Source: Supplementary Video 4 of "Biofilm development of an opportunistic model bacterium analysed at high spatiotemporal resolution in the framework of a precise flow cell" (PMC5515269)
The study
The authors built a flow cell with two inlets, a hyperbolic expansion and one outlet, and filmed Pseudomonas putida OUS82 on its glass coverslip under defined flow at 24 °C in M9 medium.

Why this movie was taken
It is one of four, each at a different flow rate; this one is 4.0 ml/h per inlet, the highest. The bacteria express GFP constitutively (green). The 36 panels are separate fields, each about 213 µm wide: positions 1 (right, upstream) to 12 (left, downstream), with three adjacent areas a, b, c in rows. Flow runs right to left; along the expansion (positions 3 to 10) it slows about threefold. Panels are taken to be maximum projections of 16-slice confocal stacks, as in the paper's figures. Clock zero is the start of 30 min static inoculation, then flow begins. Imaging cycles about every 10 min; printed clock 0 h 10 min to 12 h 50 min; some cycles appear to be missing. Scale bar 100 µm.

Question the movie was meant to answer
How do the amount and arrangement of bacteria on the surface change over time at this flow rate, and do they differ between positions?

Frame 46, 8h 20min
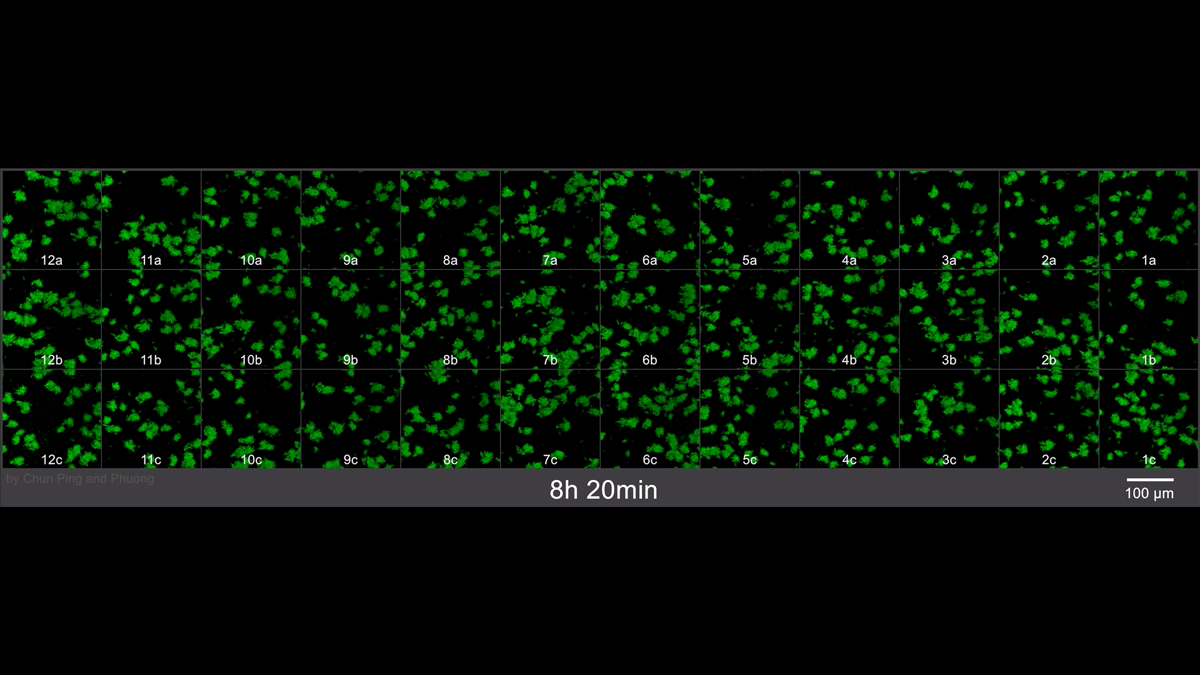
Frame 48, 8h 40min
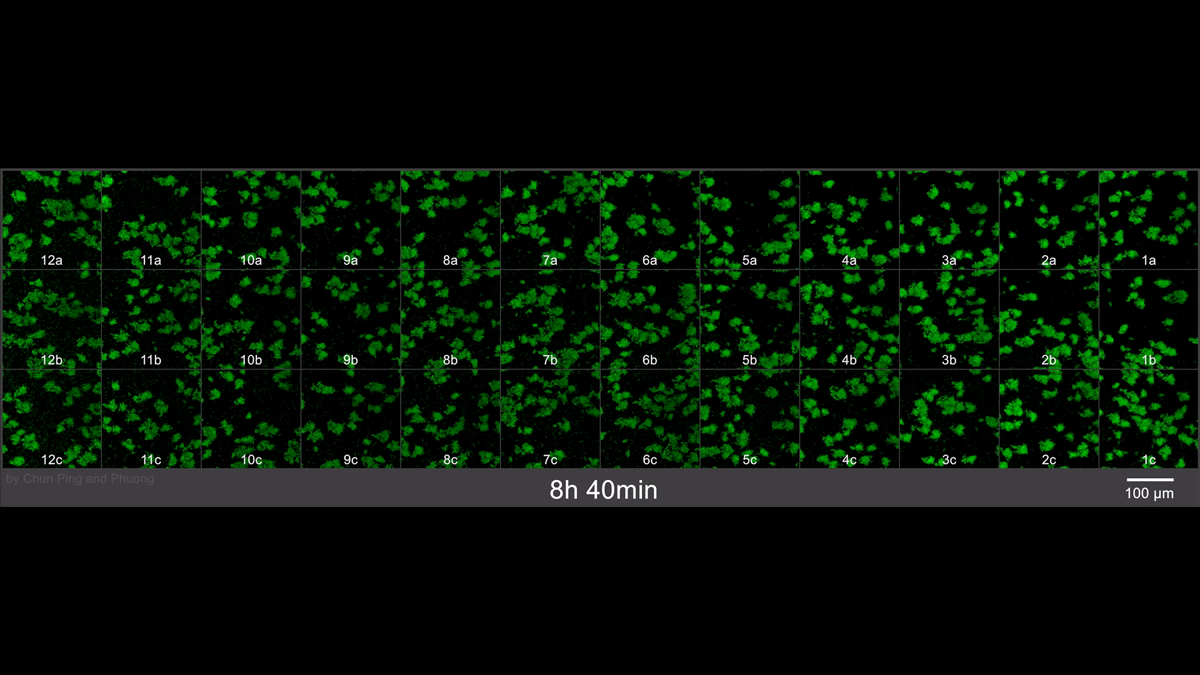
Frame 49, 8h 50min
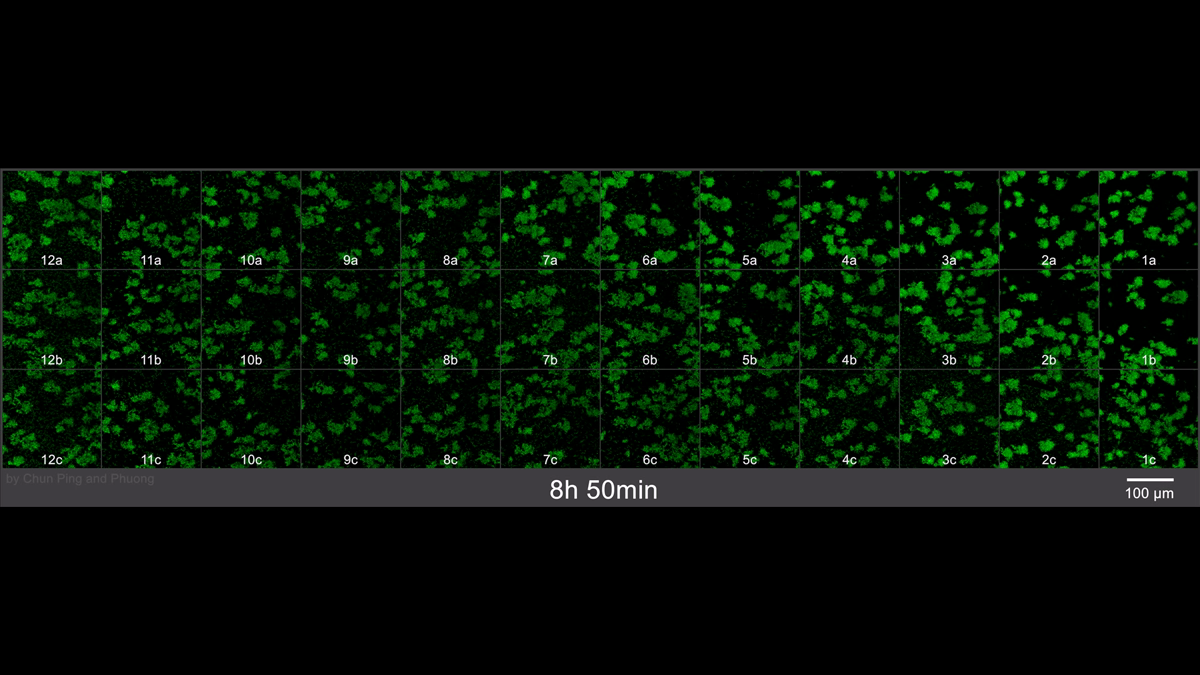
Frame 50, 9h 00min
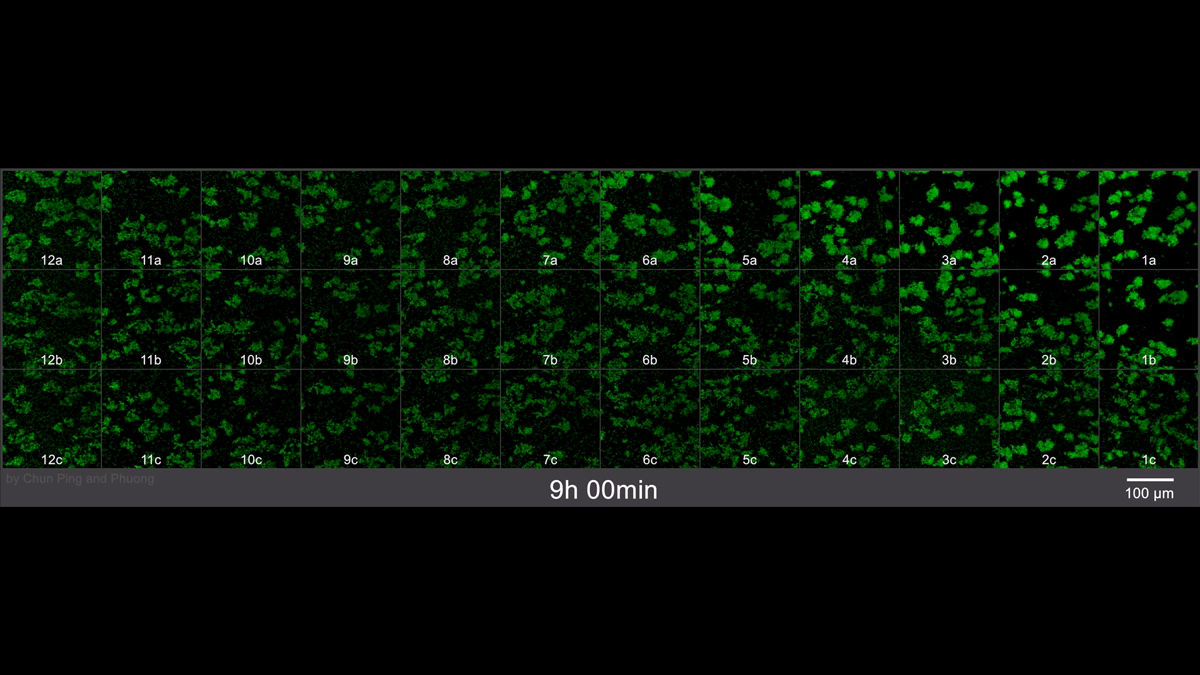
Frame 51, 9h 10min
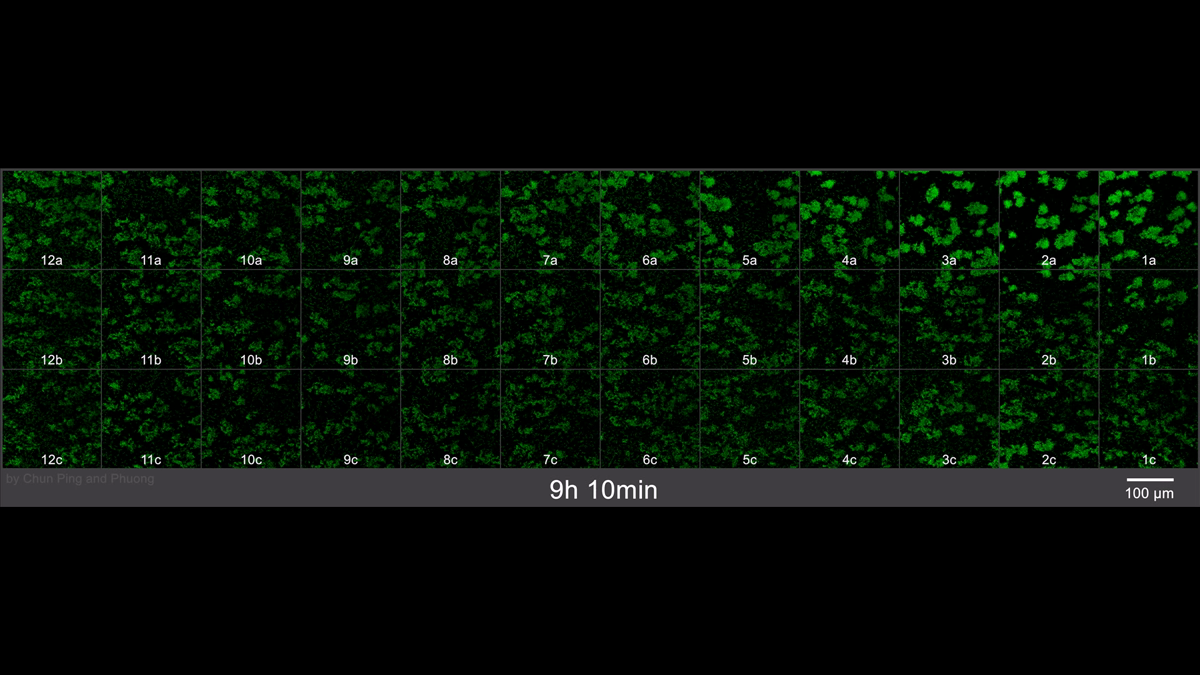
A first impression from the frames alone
The dispersal front climbs upstream too fast for depletion by the imaged biofilm alone. Seen: colonies loosen at position 12 by 8h30-8h40, at 4-5 by 8h50 and at 1-2 (rows b, c) by about 9h00-9h10, so the front crosses the chamber in roughly 30-40 min. The notes give an area doubling time of about 75 min, so biomass grows only about 1.3-1.45-fold in that time. Inference: if release starts where cumulative upstream biomass passes a threshold, and position 1 marks the start of the consumers, moving the threshold from position 12 to 1 needs about a 12-fold biomass rise, or more than three doublings. A crude fit using position number as distance needs unseen upstream biomass worth roughly 23-33 further positions. So either inlet or tubing biofilm dominates consumption or signalling, or the cue is nearly synchronous (a timer, global oxygen or medium change) with a small downstream lead, or release is self-propagating. The 'local medium depletion' account in the notes does not address this mismatch. True position spacing, channel width and thickness are not given.

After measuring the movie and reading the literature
Biofilm release timing points to unseen upstream bacteria
In four of four filmed runs the bacterial films let go first near the outlet and last near the inlet, too quickly to be timed by the combined amount of filmed bacteria upstream; unfilmed growth in the inlet tubing could explain this but was not tested, and in the fastest run the two sides of the channel released up to about 40 minutes apart near the inlet.

What was not tested comes first: nobody imaged the tubing or inlets, the cue is unknown, and each filmed flow rate is one run. The timing below is seen; its cause is inferred.

At the highest flow the P. putida colonies grow for over eight hours and then loosen, first near the outlet and last near the inlet. The first reader saw the front cross in 30-40 min and argued that this is too fast if each field waits for a threshold amount of imaged biofilm upstream.

Timing all 36 fields confirms a front, but its lead depends on the row: 36-41 min in row a, 12-23 in b, 9-14 in c. The stated figure fits 1 of 3 rows. Row a lags row c at 12 of 12 positions, by 25-42 min near the junction and 1-13 min downstream. Denser patches loosen earlier, yet the lateral effect survives control for local colony area. The other 3 of 3 flow rates show an outlet-first front and a lateral offset of the opposite sign, small enough at the two slower rates to be scan order. It does not fade downstream at 0.5 ml/h.

The first reader's arithmetic is right in direction. With real distances and width, a threshold on imaged biofilm would need 10- to 80-fold growth between ends, against at most 1.8-fold available; the fit fails in 3 of 3 other runs. But the missing amount is modest: an upstream term of about 130-270 mm2 of colonised wall, 2-4 chambers' worth, fits within 6-8 min. Methods state that inoculum filled the tubing up to the inlets and stood 30 min, so a few centimetres of colonised tubing per side would suffice.

The lateral offset suggests a cue arriving differently from each inlet, since laminar streams mix little near the junction. Against this: fitted upstream amounts differ threefold between runs, the earlier side was also locally denser near the inlet in 4 of 4 runs, and unequal syringe flow is not excluded. A timer does not explain lanes 25-42 min apart in one run. Whether the cue is depletion or an accumulating product cannot be told; an oxygen estimate was inconsistent.

The paper reports the upstream-moving dispersal, its speed-up with flow and an upstream-metabolite idea, and gives only about 8 min at this flow by its own measure. Its figures contain row differences and large error bars near the inlet without discussing them. Starvation-triggered release and downstream-biased signalling are known. What remains is a sharper case of known behaviour. Decisive tests: image the tubing, swap the syringes, inoculate one arm only.

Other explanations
1. Near-synchronous timer or global change with a small downstream lead (15%). For: mean lead only 21-24 min. Against: 25-42 min side-to-side offset in one run; position-12 onset moves from 370 to 539 min with flow rate (Table 1).
2. Unequal flow or medium between the two syringes (10% alone; may coexist). For: also gives a lateral offset of run-dependent sign. Against: does not itself make the outlet-first order. Not excluded.
3. Local density or colony size (10% as main cause of the lateral offset). For: within positions denser fields go earlier (rho -0.40 to -0.62 in the main movie; -0.36, -0.40, -0.21 in the others), and the earlier side was denser near the inlet in 4 of 4 runs. Against: the lateral term survives control for area; area explains a few minutes, not 40.
4. Self-propagating release against the flow (4%). Against: estimate only: diffusion in 30 min covers about 2 mm, not 11; freed cells go downstream; no inlet-like lateral offset predicted.
5. Imaging order, bleaching or display scaling (<3% for the main movie). Scan order shifts times by at most 9.3 min; loosening is a change of shape, not only dimming. For the small offsets at 0.1 and 0.5 ml/h scan order is not excluded.

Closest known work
Nearest opened: PMC5515269, the source: same data, upstream-moving dispersal and upstream-metabolite idea. Left as new: the threshold arithmetic with an unseen upstream term, and the side-to-side offset. PMC5741744 (opened, passages): P. putida starvation dispersal through stringent response, BifA, LapG; same release response, no flow-channel front in passages read. PMC7500354 (opened, passages): model of quorum signals under flow; downstream transport exceeds upstream and faster flow needs more cells; no dispersal. PMC3856045 (not opened): Pseudomonas detachment in microchannels under shear. PMC3419228, PMC10617509 (not opened): starvation or respiratory inhibition disperses P. aeruginosa; no spatial front in abstracts. No inlet-side-specific dispersal timing was found, but the searches cover only open titles and abstracts.

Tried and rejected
Position number as distance: replaced by real x and width-integrated wall area (width read by eye from Fig 1, so U is approximate). Imaged-biomass-only threshold: fails by fit in 3 of 3 other runs; at 4.0 rejected by arithmetic, its fit was cut from the output. Texture onset: computed, output cut, not used. Oxygen budget: inconsistent across flows. One U for all runs: disagrees about 3-fold. Offset as scan order: too large at 4.0 and sign changes between runs; open at 0.1 and 0.5. Local density as sole cause: not enough in regression, but a real contributor. Lateral decay in every run: failed at 0.5 ml/h.

